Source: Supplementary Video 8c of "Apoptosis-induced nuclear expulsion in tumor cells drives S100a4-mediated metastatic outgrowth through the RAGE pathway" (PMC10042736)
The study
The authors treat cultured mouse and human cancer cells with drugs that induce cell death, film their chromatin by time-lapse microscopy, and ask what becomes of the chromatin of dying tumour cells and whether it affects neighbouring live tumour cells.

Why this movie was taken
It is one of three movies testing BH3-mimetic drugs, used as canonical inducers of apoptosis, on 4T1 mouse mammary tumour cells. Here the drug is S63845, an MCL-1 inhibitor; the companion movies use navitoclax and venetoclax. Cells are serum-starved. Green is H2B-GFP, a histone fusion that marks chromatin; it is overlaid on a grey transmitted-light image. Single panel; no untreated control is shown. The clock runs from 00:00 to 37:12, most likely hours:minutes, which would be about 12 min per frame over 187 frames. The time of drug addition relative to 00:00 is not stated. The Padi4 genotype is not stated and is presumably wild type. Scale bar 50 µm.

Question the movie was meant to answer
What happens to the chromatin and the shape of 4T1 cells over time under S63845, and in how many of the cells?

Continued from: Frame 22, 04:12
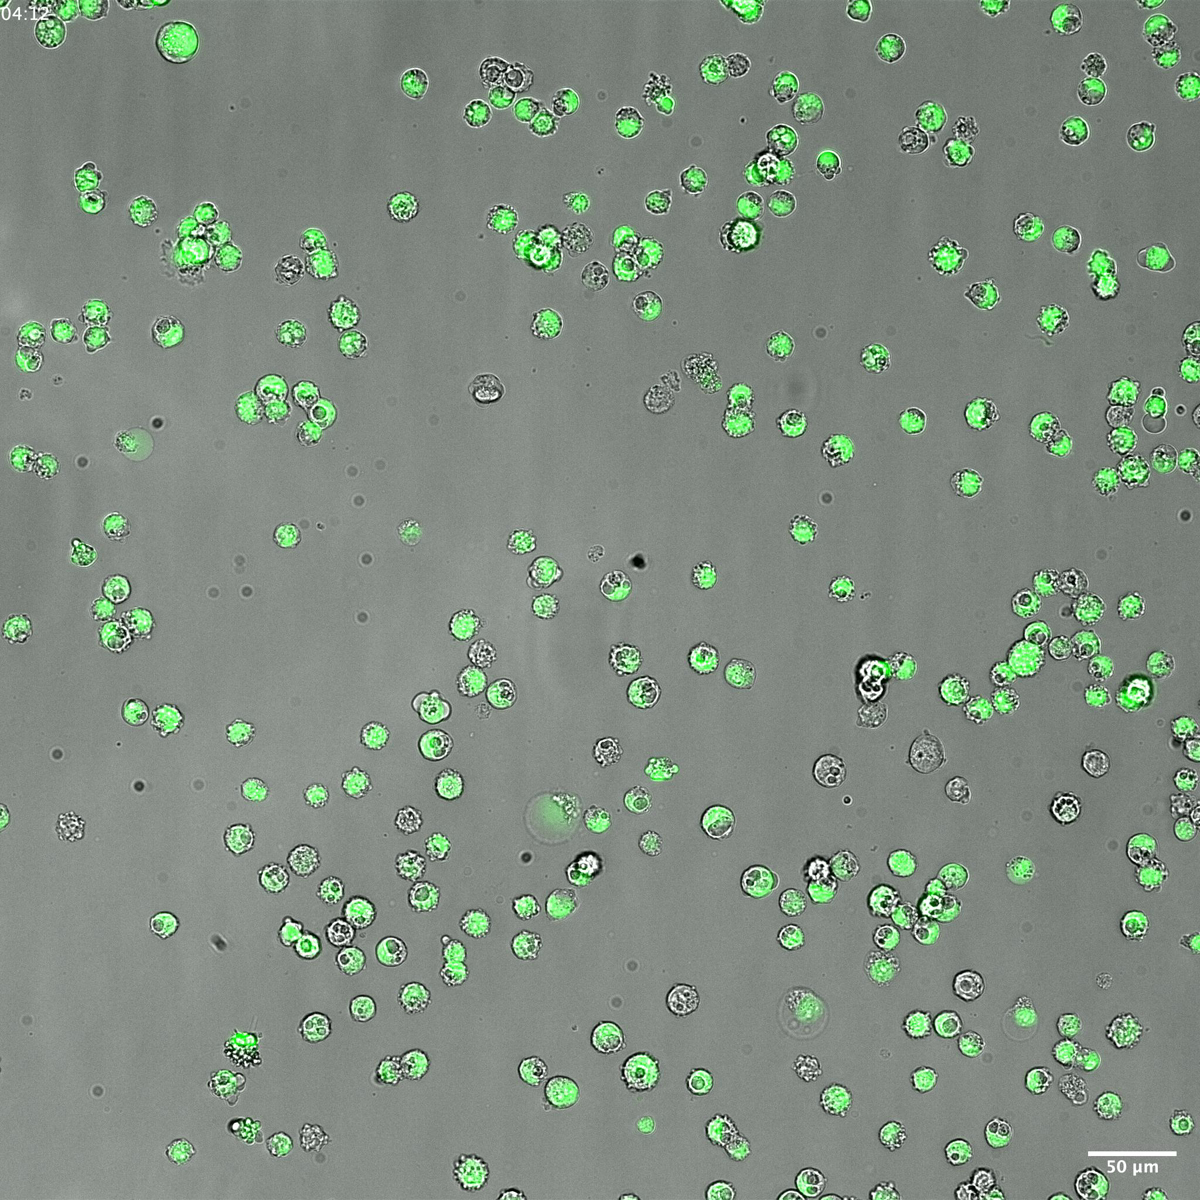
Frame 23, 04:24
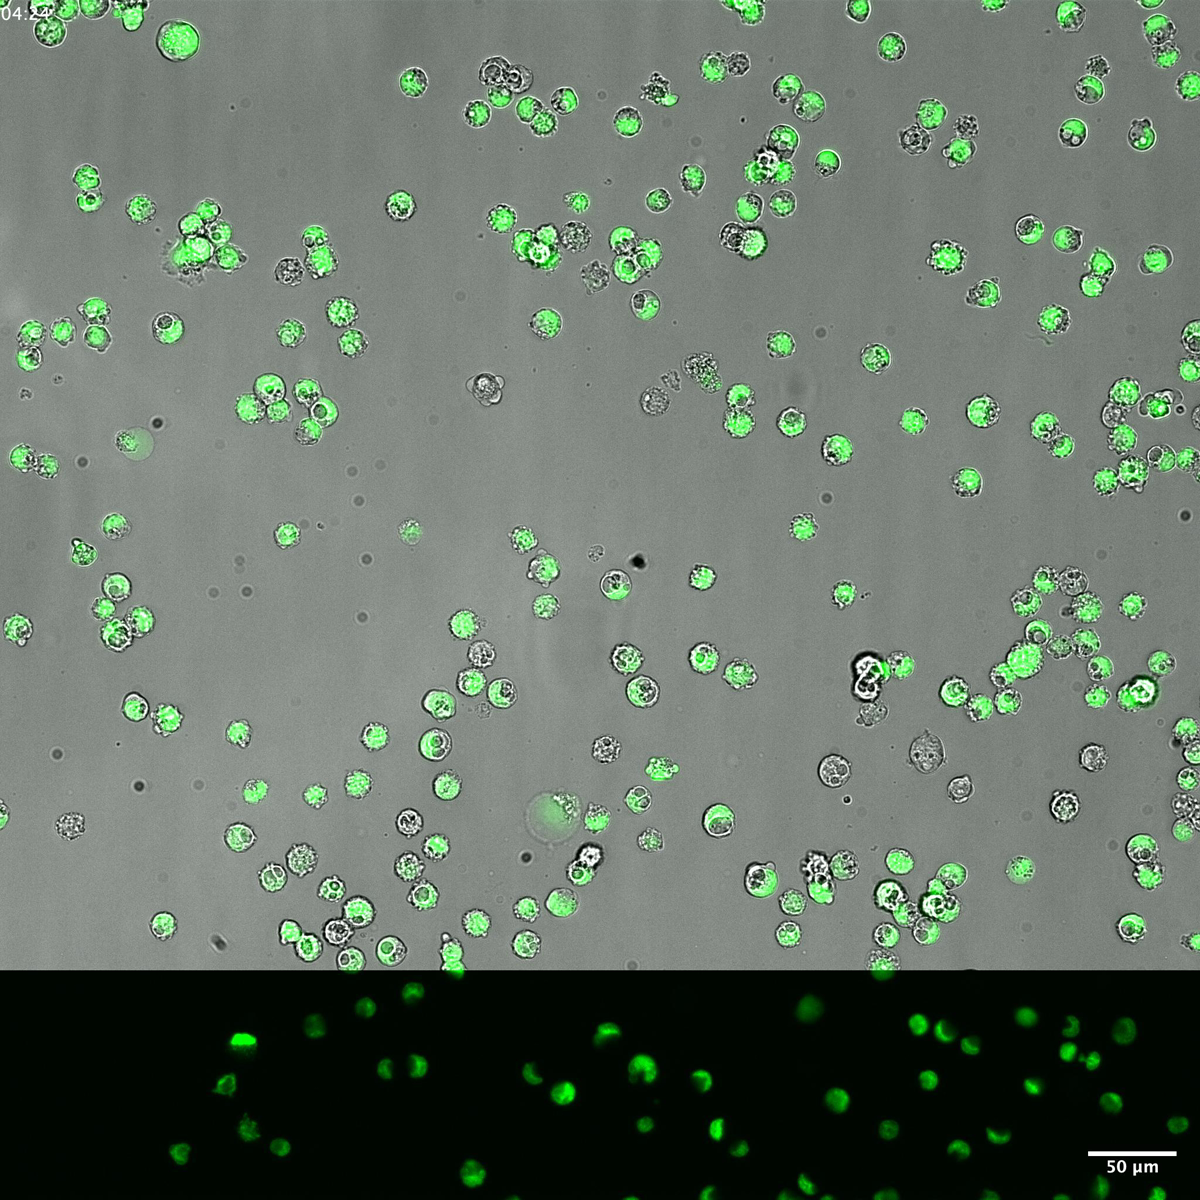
The cells are still extending and retracting blebs, while their chromatin stays contained. A cell in the left-central chain has largely resorbed its two opposite smooth lobes, whereas an H2B-GFP-negative cell in the upper half has pushed out lobes on both sides. Such quick reversal suggests a working actomyosin cortex, and in the second case that loss of H2B-GFP signal does not mean a cell is dead.

Transmitted light is missing from the lowest fifth of the field, leaving H2B-GFP alone to show chromatin shape. Most nuclei there are single, smooth-edged masses, supporting the view that the speckling came from overlying blebs. Several are true crescents where clear compartments lay before. A bleb merely lying over a nucleus should not carve out its fluorescence, so in these cells internal vacuoles or indented nuclei are likelier than face-on blebs.

The collapsed cell keeps an intense, compact chromatin bar; one neighbour's chromatin is irregular and hollow-looking. The two balloons here have not dispersed theirs.

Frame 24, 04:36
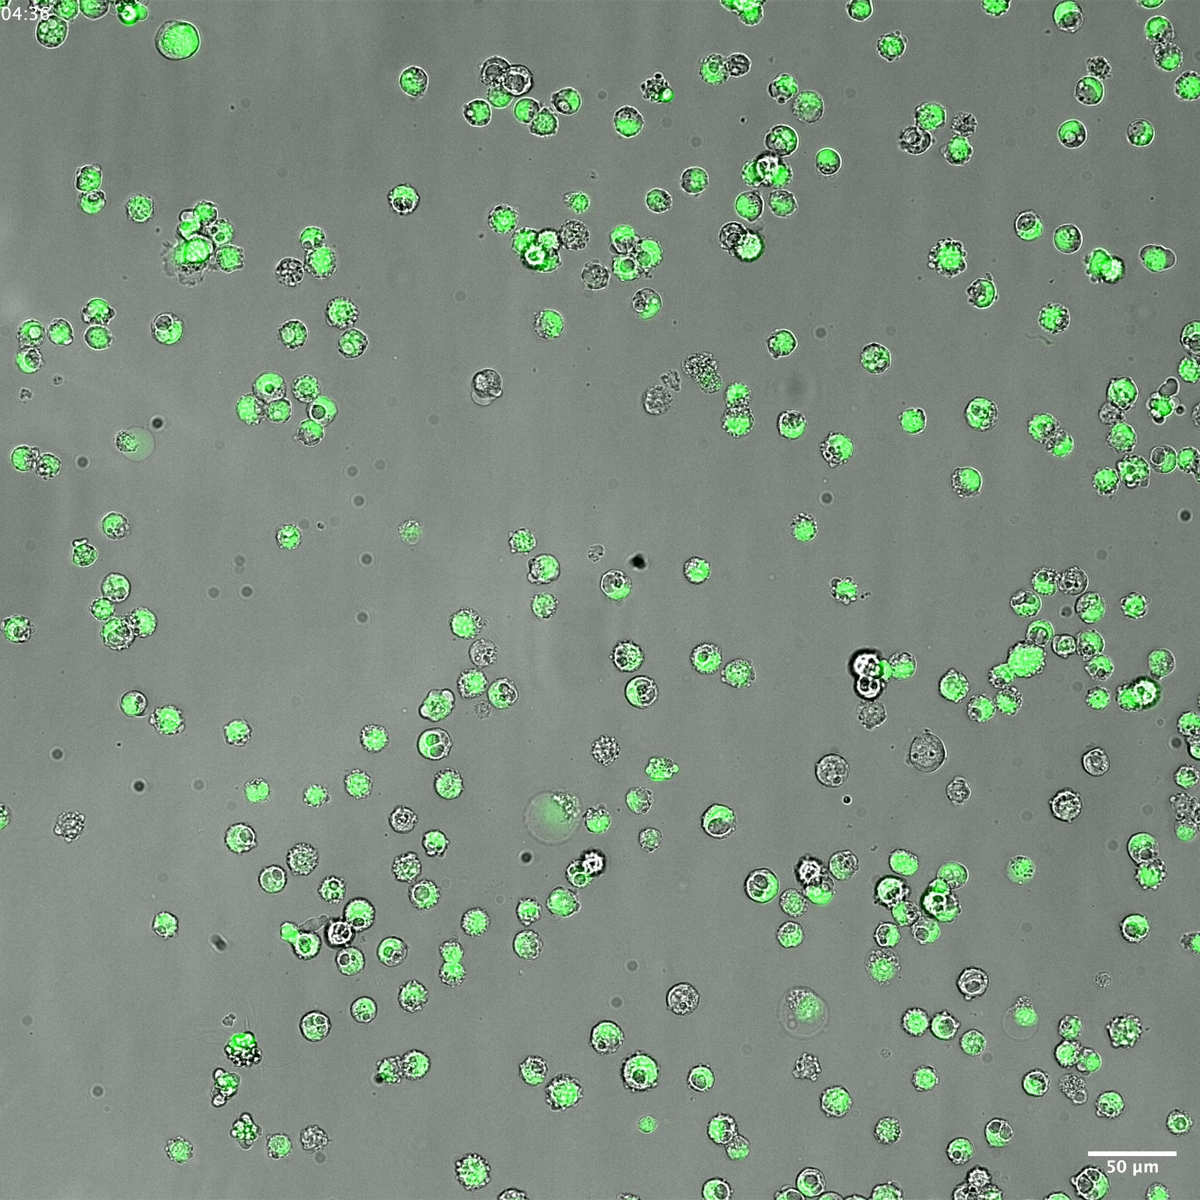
A small minority of cells now look apoptotic, while most keep their chromatin contained. With transmitted light back, the collapsed cell at the lower left is a tight cluster of dark, refractile blebs, with intense H2B-GFP gathered at one pole and fine threads around it, probably retraction fibres or drawn-out membrane. Its neighbour has lobed extensions around irregular chromatin. A ragged cell near the top and another at the upper-left edge also show smaller, brighter H2B-GFP masses, possibly condensation, though a tilt or focus change could do this in one frame.

Elsewhere surfaces are still reshaping: the H2B-GFP-negative cell has replaced its opposite lobes with one large one, fitting a contractile cortex. Several cells along the bottom that had crescent chromatin show clear round compartments where the signal is missing, supporting internal vacuoles or indented nuclei. The two balloons there still hold a central chromatin mass, so swelling has not become release. Death remains sporadic, and S63845's share is unknown.

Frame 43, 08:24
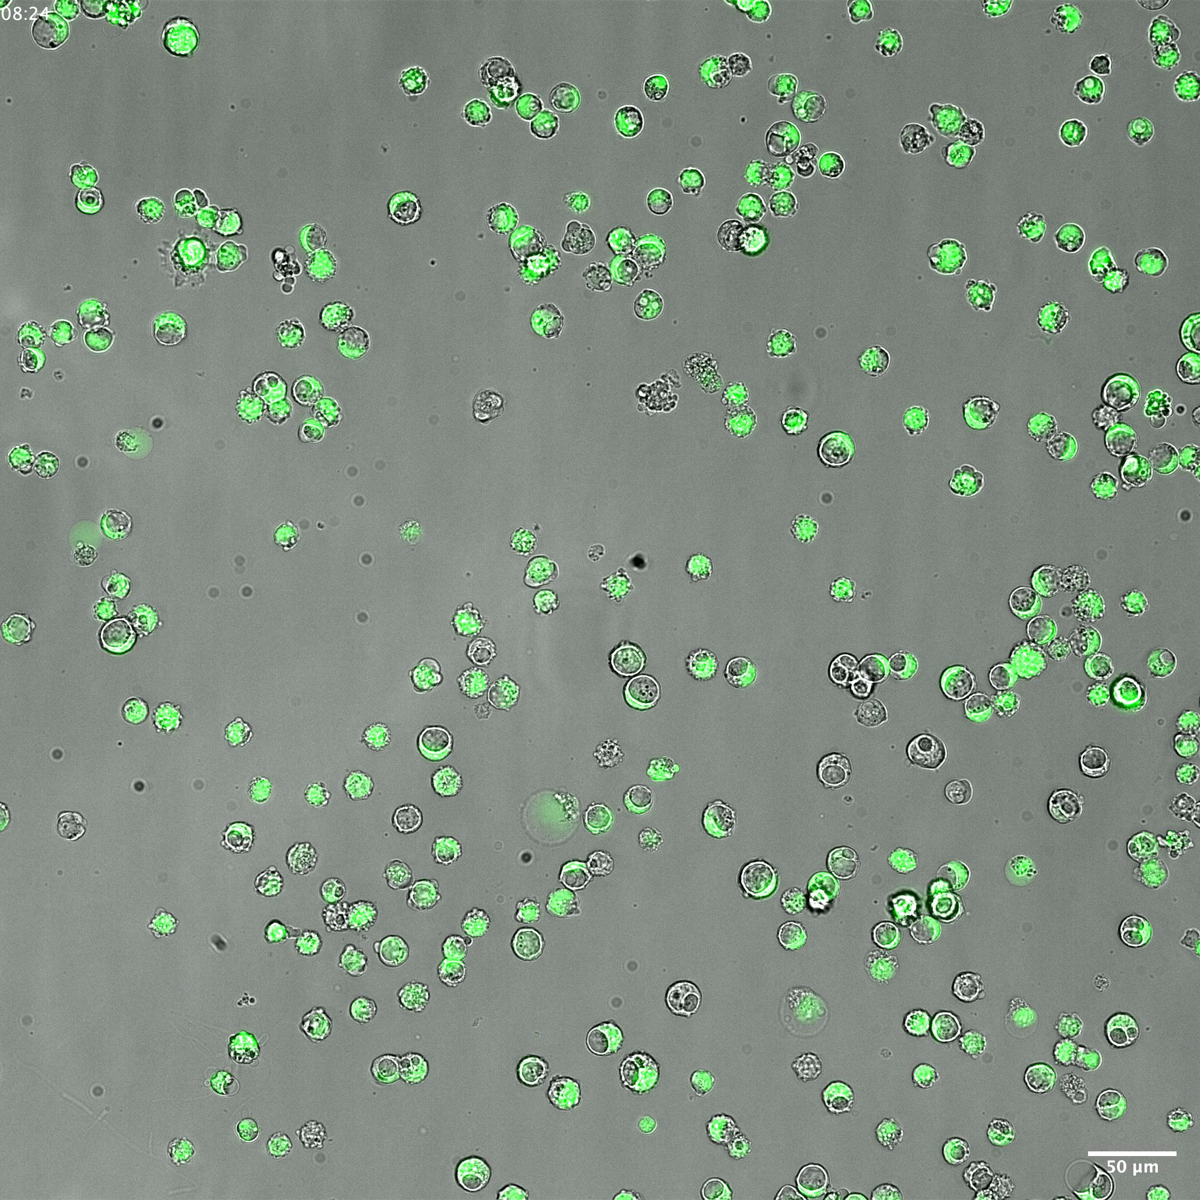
Slow fluid swelling, rather than apoptosis, is now the commonest change. A knobbly cell right of centre smooths and widens over these hours as one clear compartment fills it, pressing H2B-GFP into a rim crescent; several cells in the right-hand clusters follow. Whole-cell enlargement means net water uptake, so internal vacuoles, perhaps swollen endosomes or ER, now seem likelier than overlying blebs in these cells. Their chromatin is displaced but still contained.

Dispersal remains rare. One lobed cell at the left, between 05:12 and 05:48, becomes a small H2B-GFP-poor remnant beside a dim, lasting haze of signal, fitting chromatin release. A lobed cell in the far-right cluster instead keeps bright, irregular H2B-GFP, possibly apoptotic condensation.

Other ragged cells go quiet. The one near the top draws in its blebs by about 05:24 and then stays a smooth, compact sphere, its chromatin a bright cap at one pole; a lobed cell at the lower left has rounded up in the same way by about 08:12. Smoothing is not recovery by itself: the cell at the left that rounded up before 03:24 then released its chromatin, so these are probably shrunken apoptotic cells. S63845's contribution remains unresolved.

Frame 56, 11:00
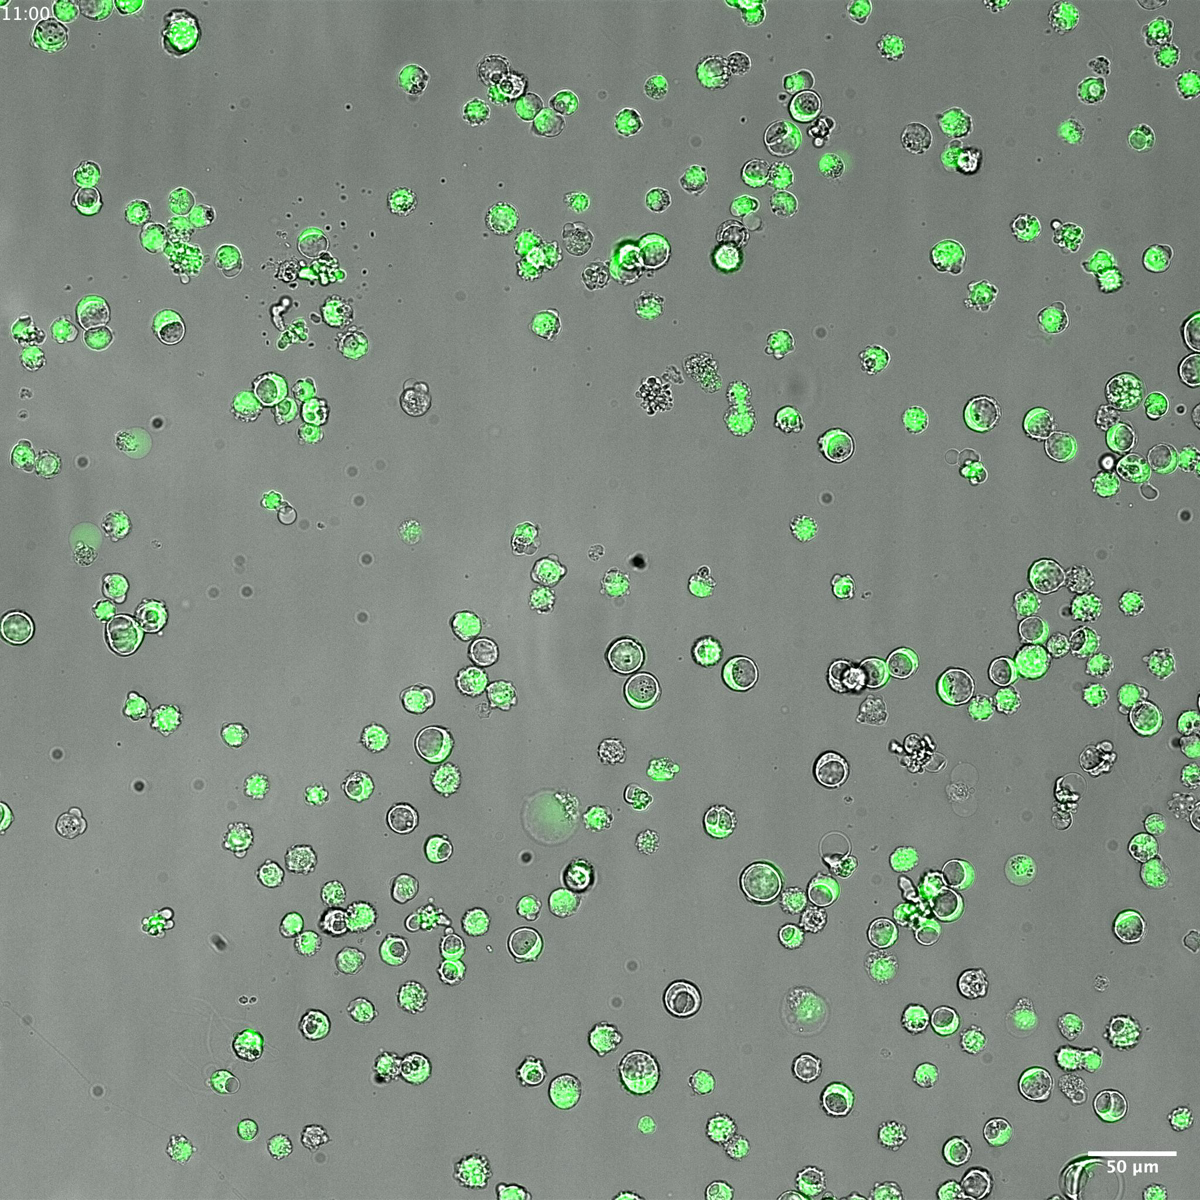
Apoptosis-like breakup is now clearer, though still limited to a minority of cells. A cell in the right half gathers large clear blebs from about 09:24, inflates them into thin-walled blisters by 10:00 and is briefly refractile at 10:12, with H2B-GFP compact throughout. Blistering therefore starts before the strongest contraction, as if cortical pressure vents fluid through weak membrane, and does not itself free chromatin. In the upper-left cluster a knobbly cell turns ragged by 09:24, sheds many small bodies and carries H2B-GFP in lumps, one bulging from its side; cells at the left and in the lower-left group also show separate bright lumps. These are the best evidence so far of apoptotic fragmentation.

Two quiet, compact cells in the upper right lose their refractile rim, one at 08:48 and the one near the top at 10:12, and turn grainy while most H2B-GFP stays in place; the first leaks a faint halo. Their membranes have probably become permeable without expelling the nucleus.

Several vacuolated, H2B-GFP-poor cells at the lower right have become ragged clusters, and one a pale ghost, so vacuolation can precede death. It is not always terminal: two swollen cells near the bottom have become knobbly again, probably by losing fluid. Most chromatin remains contained; without a control, attribution to MCL-1 inhibition stays open.

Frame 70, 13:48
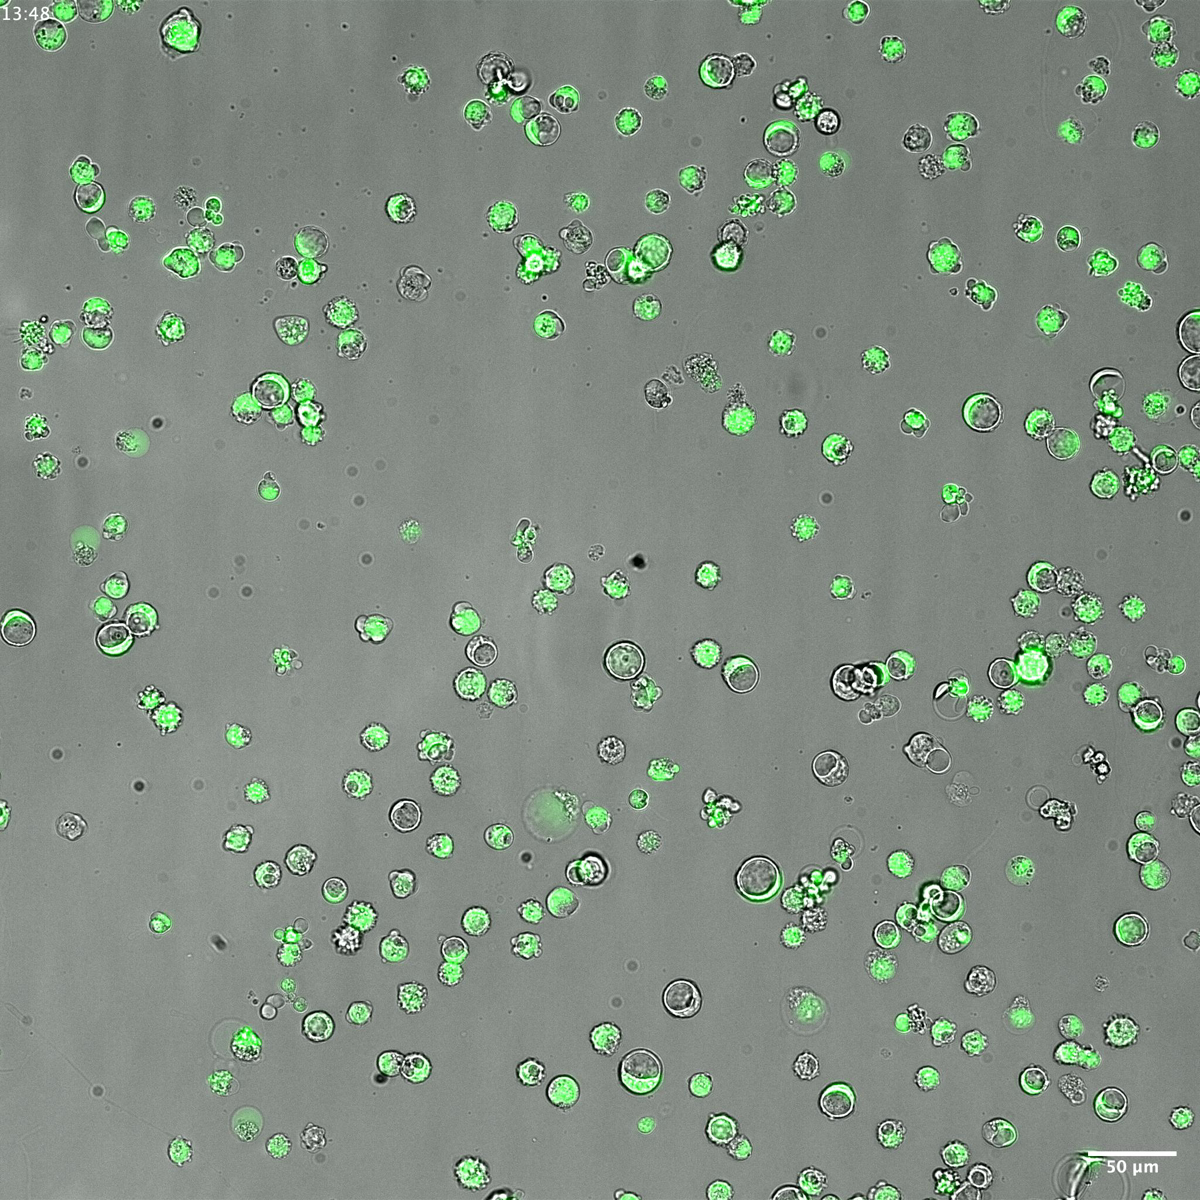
Breakup is spreading through the vacuolated cells, but swelling is not a commitment to death. A vacuolated cell in the lower right half becomes a ragged cluster with lumpy H2B-GFP, and others in the right half collapse beside thin-walled blisters, probably contraction followed by membrane failure. Elsewhere, a vacuolated cell at the upper left loses its clear space by about 12:24 and turns knobbly, as do several others, while two near the top swell anew.

Lumpy H2B-GFP need not mean lasting fragmentation. In the upper-left cluster and at the left, such cells become compact and round, so their chromatin was probably squeezed into lobes that later retracted. A ragged neighbour instead becomes smooth and grainy with dim H2B-GFP.

At the lower left, a cell that was lobed until about 07:48 and then a quiet, compact sphere swells at 12:00, and by 12:12 it is a grainy remnant under a dim, even H2B-GFP lobe that lasts. One cell has thus gone from blebbing through about four hours of shrinkage to release, which makes the rounded cells more likely shrunken corpses than survivors. Its larger neighbour, long collapsed, sprouts clear blisters at 13:36 and a wide pale balloon by 13:48, yet its chromatin stays lumped, so the membrane can fail without release. This remains uncommon, and most chromatin is contained.

